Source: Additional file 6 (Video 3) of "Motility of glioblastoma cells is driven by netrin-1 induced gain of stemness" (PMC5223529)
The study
The authors use patient samples, mouse xenografts and 3D cultures to test what the secreted guidance protein netrin-1 does in glioblastoma, in particular to stem-like tumour cells and cell invasion.

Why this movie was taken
It is the control for a set of mixed-spheroid movies in which the U251MG cells carry different netrin-1 constructs. Primary human glioblastoma stem-like cells (GBM9, unlabelled) were mixed 1:1 with U251MG glioblastoma cells carrying the empty pLVX vector and expressing GFP (green). The mixture formed a spheroid over 24 h and was then embedded in Matrigel. Single panel: transmitted light (grey) overlaid with GFP epifluorescence, Cell-IQ system, 10x objective. The printed clock runs from 0 h to 23 h 18 min over 73 frames, about 19 min apart on average (the caption says 30 min). Scale bar 200 µm.

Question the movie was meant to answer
Does the mixed spheroid change in shape or area in Matrigel over about a day, and how do GFP-positive and GFP-negative cells behave and where are they located?

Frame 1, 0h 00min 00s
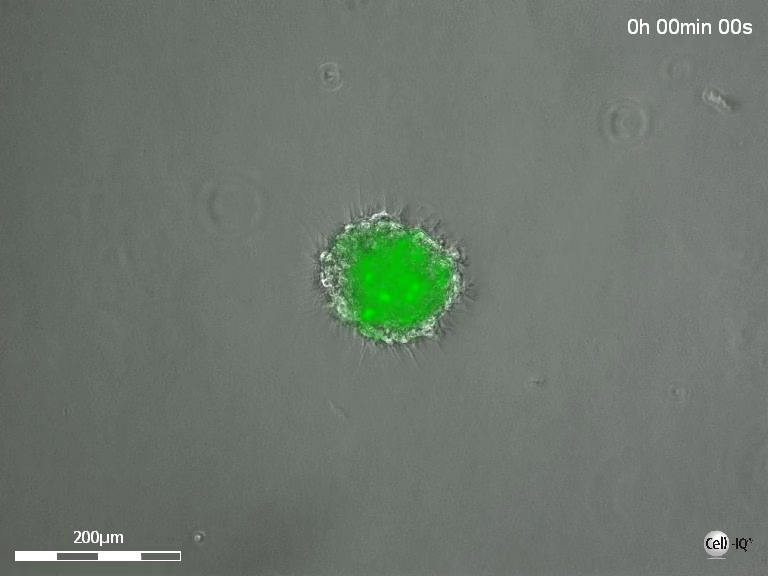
Two glioblastoma populations have joined into one compact spheroid about 160–170 µm across: unlabelled GBM9 stem-like cells and U251MG cells carrying the empty vector, with GFP marking the U251MG lineage. Cell–cell adhesion and cortical tension hold such an aggregate together. Matrigel, rich in laminin and collagen IV, offers the outer cells integrin ligands to grip, so invasion depends on whether traction on the matrix overcomes cohesion. As the empty-vector control, this spheroid shows how the mixture behaves without an added netrin-1 construct; it is not necessarily netrin-free, since the cells may make their own.

The spheroid is already engaging the matrix. Fine, roughly radial processes, some 20–40 µm long, reach into the gel around most of the margin, while no cell bodies have clearly left. They are probably actin-based protrusions probing and pulling on Matrigel, though thin processes would carry too little GFP to reveal which cell type made them. GFP fills the interior, with a few brighter cells, and fades toward a rim of rounded cells. The populations have probably partly sorted during the 24 h of aggregation, with U251MG inside and GBM9 outside, but the thicker centre also adds fluorescence in widefield. GFP does reach the edge in places, so any sorting is incomplete.

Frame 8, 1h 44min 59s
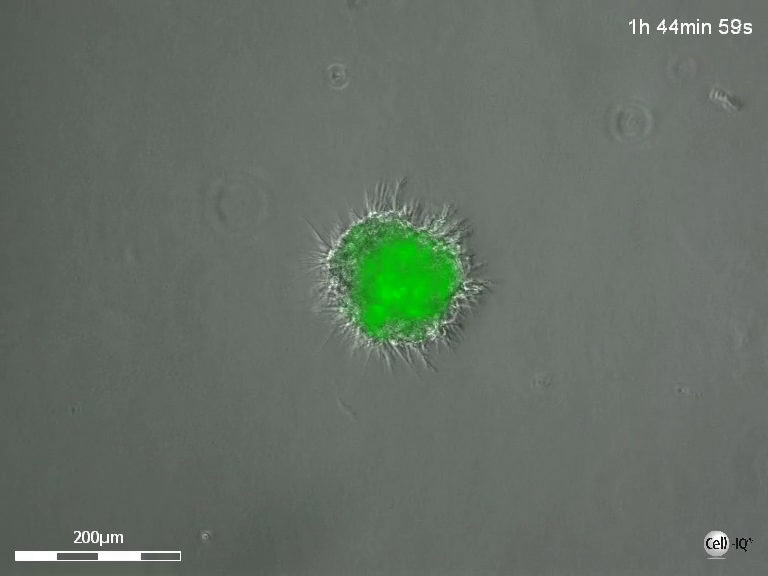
The outer cells are moving from probing the Matrigel to gripping it. Over 105 minutes their processes steadily become thicker, denser and longer, the longest now about 50 µm, and beside the spheroid's flank several form a ragged tuft. Over the same period, many rounded rim cells lose their smooth, bead-like outlines and blend into the bases of these processes. Integrin adhesions are probably stabilising actin-rich protrusions, letting these cells elongate and pull outward, though neither adhesions nor force is visible here.

The spheroid body stays about the same width, and no cell body has clearly detached. Cohesion therefore still holds the mass together, and any increase in outline comes from protrusions rather than from invasion or growth.

GFP-positive U251MG cells remain mainly inside, with some reaching the margin, and the processes show no clear GFP. That fits GBM9 cells making many of them, but thin U251MG processes could be too dim to detect. GFP brightness fluctuates between frames without a trend, so it says nothing about expression.

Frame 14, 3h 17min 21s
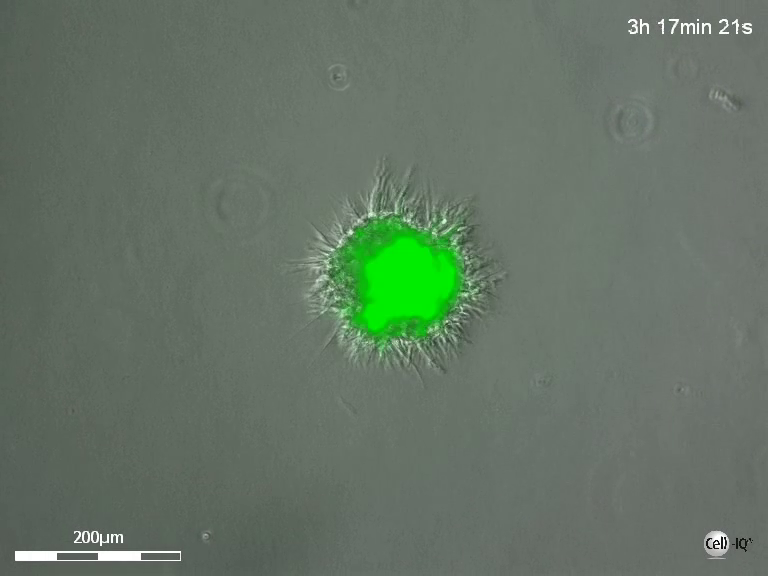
The outer cells keep extending into the Matrigel while the spheroid body holds together at about 160 µm. Over these 92 minutes the fringe fills in around nearly the whole margin. The longest processes gain about 15–25 µm to reach roughly 65 µm, and many now have broad, tapering bases. This gradual lengthening suggests that protrusion outpaces retraction, probably through actin assembly and firmer matrix anchorage. Some bases may be rim cells elongating outward, but no cell body has clearly left, so the larger outline still reflects reach rather than dispersal.

GFP jumps within one frame interval and the cell-free gel brightens too, which points to a detection or display change, not new expression. The stronger signal shows GFP in parts of the dim rim and traces at a few process bases. U251MG cells therefore probably contribute to the fringe, weakening the idea that it is mainly GBM9, although out-of-focus light could add to this. The saturated core no longer resolves individual cells.

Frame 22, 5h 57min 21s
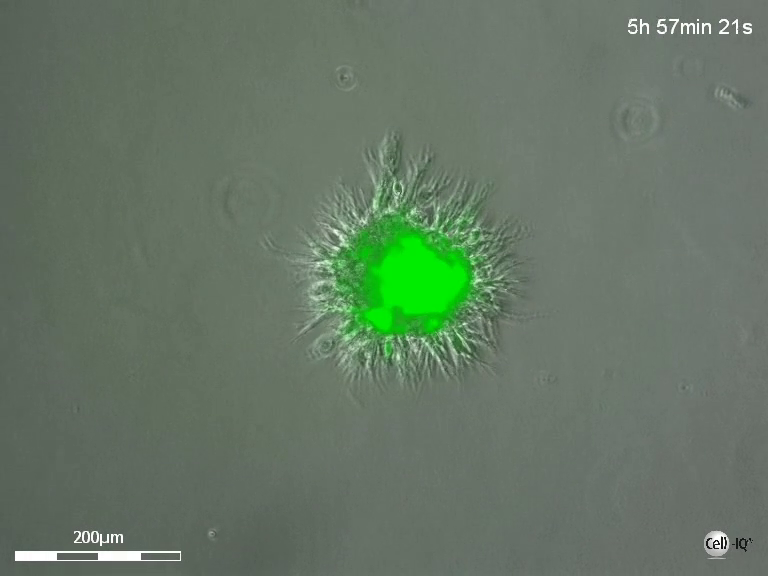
Rim cells are now moving their bodies into the Matrigel, so protrusion is becoming invasion. Oval cell bodies appear among the processes, most clearly in the longest strand. One lies about 30 µm beyond the compact margin, and a swelling farther out has probably travelled along the strand as its tip advanced from about 65 to 100 µm in 160 minutes. Probably the leading process anchors first and actomyosin contraction then pulls the nucleus and body forward. Neighbours sharing a strand may follow an opened path, though matrix remodelling is not visible. All these cells still seem connected to the mass, so none has clearly dispersed.

One GFP-positive cell now stands out as a discrete, radially elongated body just outside the core, and GFP traces several other strands. U251MG cells therefore join the invasion, which out-of-focus glow alone cannot explain. Many GFP-dim bodies, probably GBM9, move out too. The saturated core varies by some 10% from frame to frame and ends only slightly smaller, with one lobe joined to it by a narrowing neck. The dimmer GFP area outside it grows, which fits U251MG cells spreading outward without clear evidence yet that the interior is emptying.

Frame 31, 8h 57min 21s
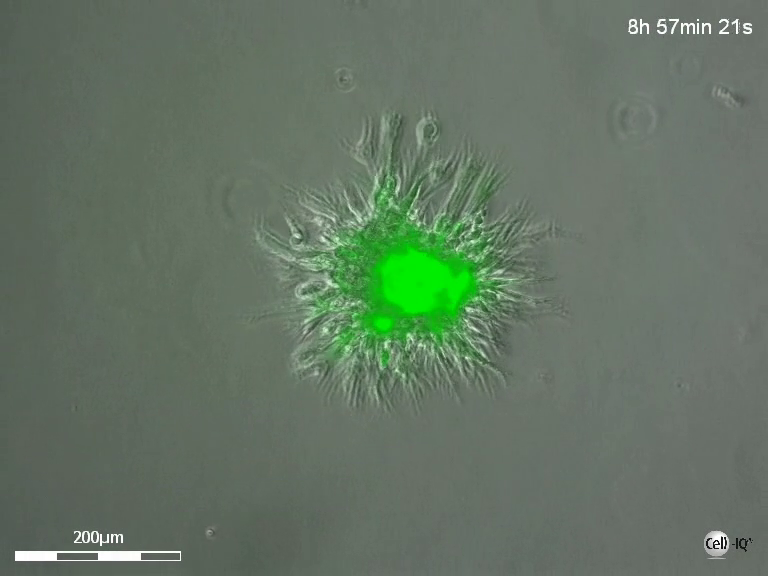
Invasion is now spreading around the spheroid, with U251MG and GFP-dim cells leaving along shared paths. The leading strand gains only about 25 µm in three hours, more slowly than before, while neighbouring strands lengthen and separate into prongs. In one prong a GFP-dim body moves toward the tip; for one frame, at about 8 h 37 min, two swellings lie in line there, and 20 minutes later a single rounded body sits roughly 90 µm beyond the compact margin, with fine processes ahead and a stalk behind. Two cells may share the prong, or one cell body may have slid into a swelling of its own leading process. Rounding could mean a weakened grip between steps or preparation for mitosis; no division is visible. The whole outline widens by roughly 60 µm, too fast for proliferation to explain, so outward movement and elongation of existing cells are the likely cause.

GFP now marks cell bodies at strand bases and runs along several parallel strands, while the farthest tips stay dim. U251MG cells thus follow or accompany leaders that are probably often GBM9. The saturated core now loses about a quarter of its area and sheds one lobe as GFP appears farther out, supporting export of interior cells, although thinning or signal changes could contribute.

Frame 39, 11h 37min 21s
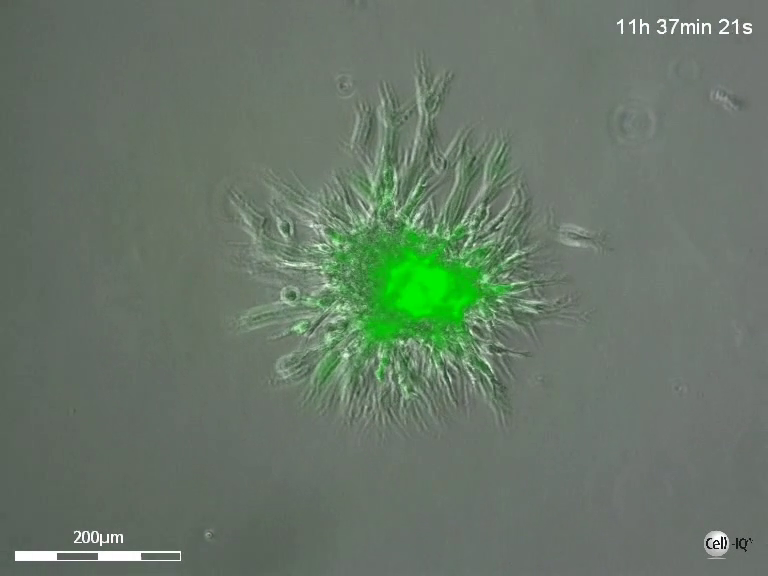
The invasion now advances in bursts, with leading cells pausing while rounded and then re-elongating. The rounded body in the leading prong holds its position for about an hour while keeping fine processes ahead of it, then stretches into a strand with a forked tip, which gains roughly 60 µm in the last 100 minutes. Because those processes persist, grip is probably only partly lost. Mitosis is another explanation: the fork could be two daughters, but no division is resolved, and a branching leading process or a second cell is equally possible.

A body in the neighbouring strand also rounds up, then sends a process sideways that reaches the leading prong by the end of the interval. Front cells therefore contact one another across strands as well as extending outward.

On another flank, a GFP-dim cell body, or a closely aligned pair, appears beyond the fringe along the course of an earlier thin process. From about 11 h it lacks a visible link to the mass, making it the first likely detachment, though an out-of-focus tether may remain.

More U251MG cells show GFP in radial strands, still mostly behind GFP-dim tips. The saturated core flickers but ends smaller and patchier, consistent with continued outward cell movement and thinning, though detection changes may contribute.

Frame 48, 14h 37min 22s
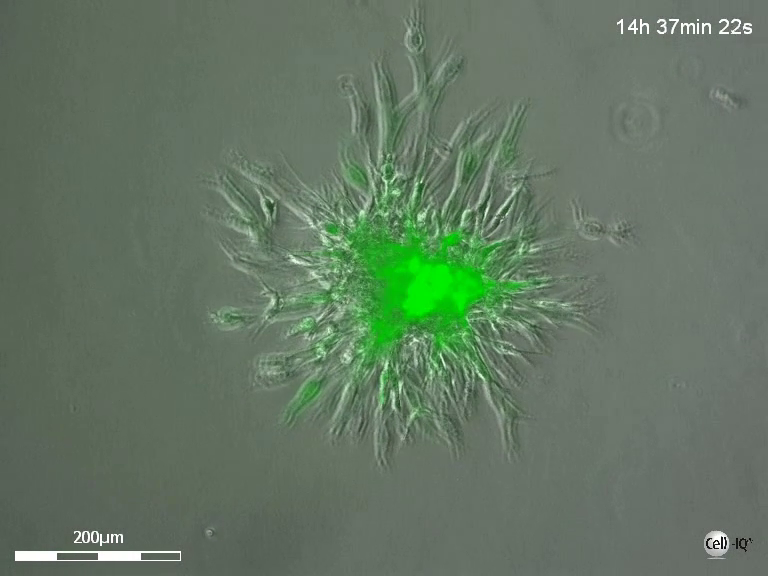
U251MG cells are now moving well into the gel as individual bodies rather than only filling strand bases. One GFP-positive spindle advances about 45 µm in three hours and ends near the front of its strand, and other discrete GFP-marked bodies appear among neighbouring strands. These cells can therefore reach the local front, so the idea that GFP-dim cells lead holds only for the farthest tips.

The forked leading strand soon holds two bodies, one in each arm. The body that rounded up earlier may have divided, but two swellings were already present in that prong before it rounded, so a second cell is at least as likely. One arm and its body lead the gain of about 60 µm; this body rounds up again with thin processes still pointing ahead, suggesting stepwise migration. Another rounded body elsewhere becomes branched without dividing visibly, showing that rounding need not mean mitosis.

The apparently detached cell or pair first compacts, then resolves into two bodies about 35 µm apart, with processes of their own. Division is possible, but two adjacent cells separating, or one cell swelling at both ends, would look similar. The outline widens all round, whereas the saturated core mainly fluctuates; it no longer supports steady emptying of the interior.

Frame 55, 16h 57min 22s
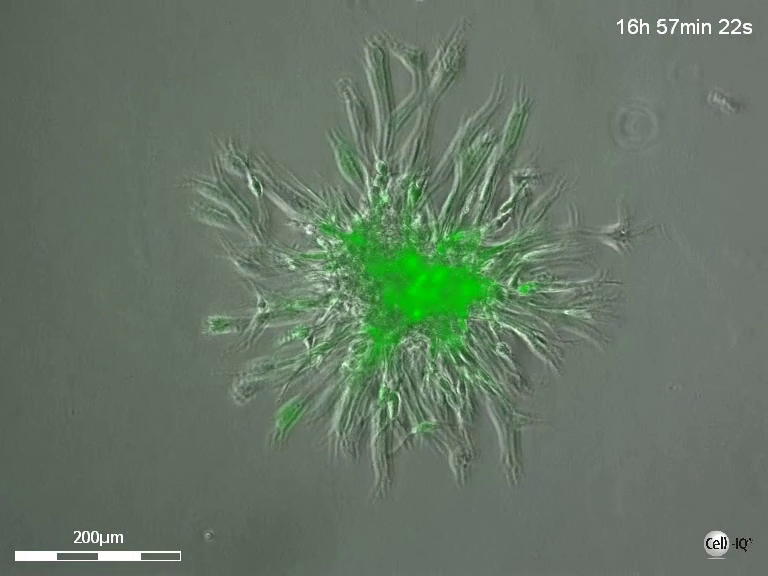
The leading cell now appears to break away, so invasion starts to include dispersal. Its rounded body first sits just ahead of the farthest strand, then a clear gap opens behind it at about 16 h and it leaves the field during the last hour, though a thin tether could be missed. Collective strands may thus release single cells when rear contacts give way. The strand end left behind sends a process sideways to its neighbour instead of simply following.

Elsewhere many fronts gain about 15–50 µm. One GFP-marked U251MG spindle moves outward roughly 35 µm and another about 28 µm, while a GFP-bright body separates from the core along a strand.

The earlier detached "pair" becomes one star-shaped body within about 40 minutes, its mass shifting to the outer of the two swellings. That is what one cell would do if its nucleus and body moved into a swollen leading process, and it weakens the division reading. A thin process or strand toward the spheroid also makes its detachment less certain. In one strand a cell, or a file of cells, becomes beaded; blebbing, squeezing or early death could explain it.

Core GFP drops and recovers from frame to frame, with isolated U251MG cells dimming in the same frames, so most of this change is probably detection rather than emptying.

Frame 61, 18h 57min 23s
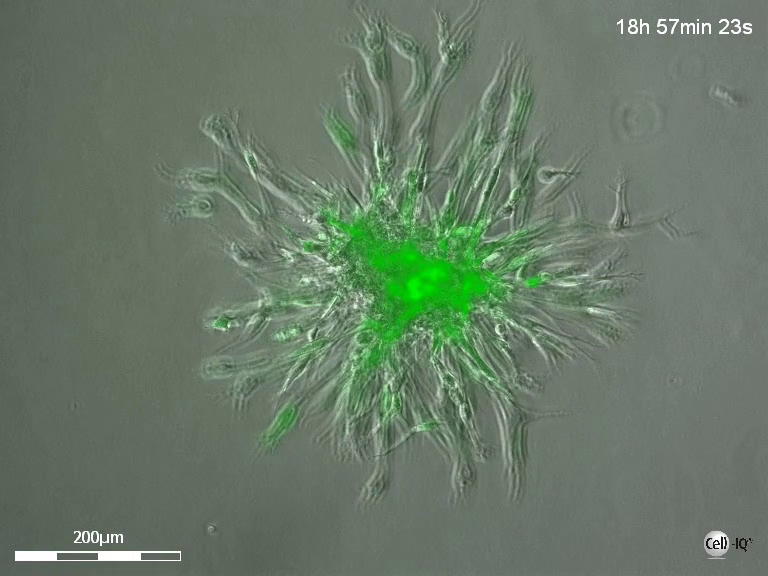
Invasion continues all round, but some outer cells now extend across the radial direction rather than simply moving away. The star-shaped cell beyond the fringe draws in its broad trailing part over about an hour while lengthening another process almost at right angles, to roughly 60 µm. It has probably repolarised by moving actin assembly to a new front. A thin strand still runs from the spheroid to the cell's base and on to a forked tip on its far side. The cell may be anchored to this strand or merely lie over it, so the turn does not establish that it is free. Nearby, a rounded cell also points a thin process sideways, toward the turning cell.

Many fronts gain 20–40 µm, those on the lower flank less, about 10–20 µm. Two GFP-marked U251MG spindles shift outward only about 15–20 µm, still within the invasive zone. At several tips GFP-dim bodies round up; none visibly divides.

In the beaded strand, the lower part condenses into one compact body that ends rounded but intact, making early death less likely and squeezing or transient contraction more plausible. Core GFP flickers without a trend, so it adds no evidence of emptying.

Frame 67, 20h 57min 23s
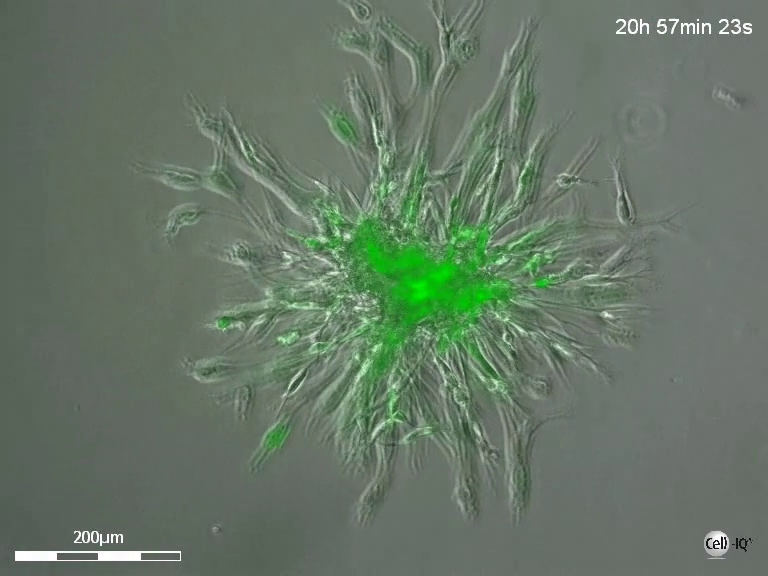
The invading cells keep moving by extending, rounding up and re-extending, and the lower flank, slower before, now advances about 25 µm. The clearest cycle is at the upper-left front. GFP-dim bodies still partly rounded there at first stretch out after about 40 minutes, one sending a long pointed process that takes the front roughly 30–35 µm farther. A neighbour becomes a curved spindle whose leading process bends away from the radial direction. A long, thin trailing process still joins it to the mass, so it is turning while tethered rather than clearly escaping. None of these cells visibly divides, which favours renewed grip over mitosis as the reason for re-elongation. The cell from the beaded strand also stretches out again, so it was contracted rather than dying.

The star-shaped cell simplifies into a teardrop with its process still pointing along the new axis. Its rear barely moves, so it has probably repolarised while generating little net traction. A rounded cell nearby keeps a process aimed at it, and a fine thread from the teardrop side narrows the gap between them; contact is not yet clear.

U251MG cells differ among themselves: one GFP-marked spindle advances about 25 µm, another only about 12 µm. Core GFP looks patchier, but this is within its earlier flicker.

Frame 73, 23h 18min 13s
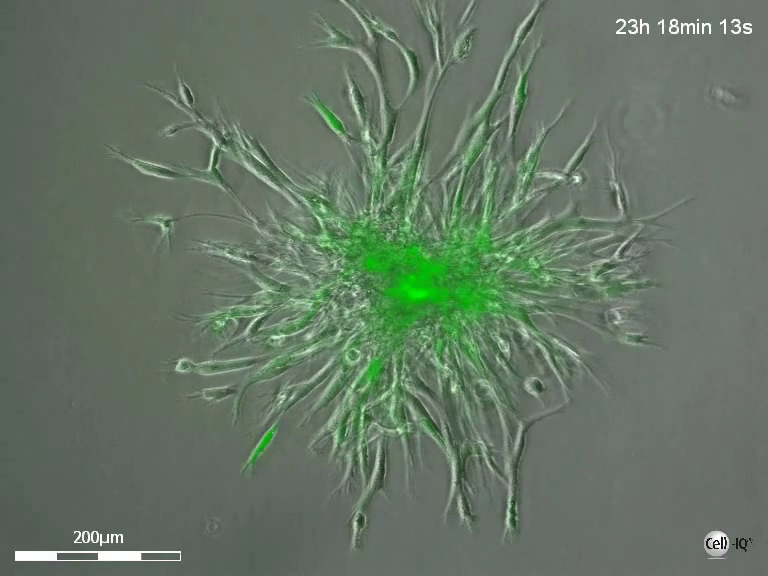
The spheroid ends the day as a broad, radiating network of invading cells, most still linked to its centre. Many processes sharpen and core GFP changes together across a 41-minute gap, when the focal plane probably shifted, so I do not read the full difference as growth or emptying. In the steadier last hour, the lowest strand gains about 15 µm and its leading body rounds up near the tip; the upper-left front gains under 10 µm. Extension thus remains uneven and stepwise.

The strand passing beside the teardrop-shaped cell now shows sharply, running unbroken from the mass to a long pointed tip. The turned cell on the opposite flank keeps its thin trailing process. Connected cells therefore make up most of the front, and strands touch or cross in several places.

Two bright U251MG spindles look slimmer but barely move. Weak GFP now follows the shape of several farther cells, including an arched cell at the upper front and the body nearing the tip of a lower strand, which advances about 25 µm in the last hour. The teardrop cell has almost none. Some dim front cells are therefore probably U251MG with little reporter or previously out of focus, so dimness alone does not identify GBM9.

The outline reaches about 700 µm across, from roughly 215 µm including the first processes. These control cells invade robustly without an added netrin-1 construct, chiefly by migration and elongation; no division was resolved.

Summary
A mixed spheroid of GBM9 and U251MG glioblastoma cells turns into a radiating network over a day, as its outer cells probe, grip and then enter the Matrigel. At 0 h the compact mass (160–170 µm) already bears fine processes, and GFP-marked U251MG cells lie mainly inside a GFP-dim rim. Until about 3 h 17 min the processes lengthen to about 65 µm while cohesion holds the body together. By 5 h 57 min cell bodies follow them outward. Actin-driven protrusion, integrin grip and contraction probably power this, though none is labelled.

From about 9 h invasion spreads all round as strands carrying both GFP-positive and GFP-dim cells, with leading cells repeatedly rounding up and re-extending. From 11 h 37 min neighbouring front cells also send processes across to one another. Discrete U251MG spindles reach local fronts by 14 h 37 min. A leading cell appears to break away at about 16 h, but most cells remain linked to the mass. By 23 h 18 min the outline is about 700 µm across. No division was resolved, so migration and elongation best explain the expansion.

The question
The movie answers the shape and area part clearly: the round spheroid becomes star-shaped, and its tip-to-tip width rises about threefold, from roughly 215 to 700 µm (0 h, 5 h 57 min, 11 h 37 min, 23 h 18 min). The area inside the outline grows about tenfold, or about eightfold if the bays between outer strands are left out. It still includes gel between strands, and some tips leave the field.

It answers the cell-type part only partly. GFP-positive cells start mostly central, and many remain there, while others enter strands and reach local fronts (14 h 37 min, 18 h 57 min, 23 h 18 min). Cells with dim GFP hold most of the farthest tips, but after the late focus change several show weak GFP, so they need not all be GBM9. Core saturation, flicker and focus changes prevent counting. One control spheroid cannot show netrin-1's effect.

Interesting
GFP-dim cells occupy most distant tips from about 9 h onward. GBM9 may lead and open paths for U251MG, or may simply start nearer the edge, and some dim cells are probably weakly expressing U251MG. In the same study's U251MG-only movie, one spheroid of similar size spreads later and encloses less than half this area after 24 h, which fits a GBM9 contribution, but culture and imaging differ. I am moderately sure of the pattern but unsure of its cause. Labelling both lines with different nuclear reporters, imaging in 3D and comparing single-type spheroids would test it.

Front cells round up and re-extend without visible division (11 h 37 min to 20 h 57 min), mostly keeping fine processes ahead. One such body precedes a fork with a cell in each arm, the best candidate for a division, but a second cell may already have been there. This could be adhesion turnover or squeezing through tight gel. I am fairly sure of the cycle, less so that mitosis is absent. A cell-cycle reporter, an actin marker and faster imaging would separate these, with gel density varied.

Some outer cells extend processes across the radial direction: a leading pair of strands by 11 h 37 min, a lower strand by 14 h 37 min and the star-shaped cell by 18 h 57 min. They may be repolarising or linking strands; glioblastoma cells elsewhere form long actin-based tumour microtubes that interconnect them (PMC6888727). I am fairly sure of the sideways extension, but not that the cells are connected. Membrane labelling, dye transfer and laser cutting would test for connections.

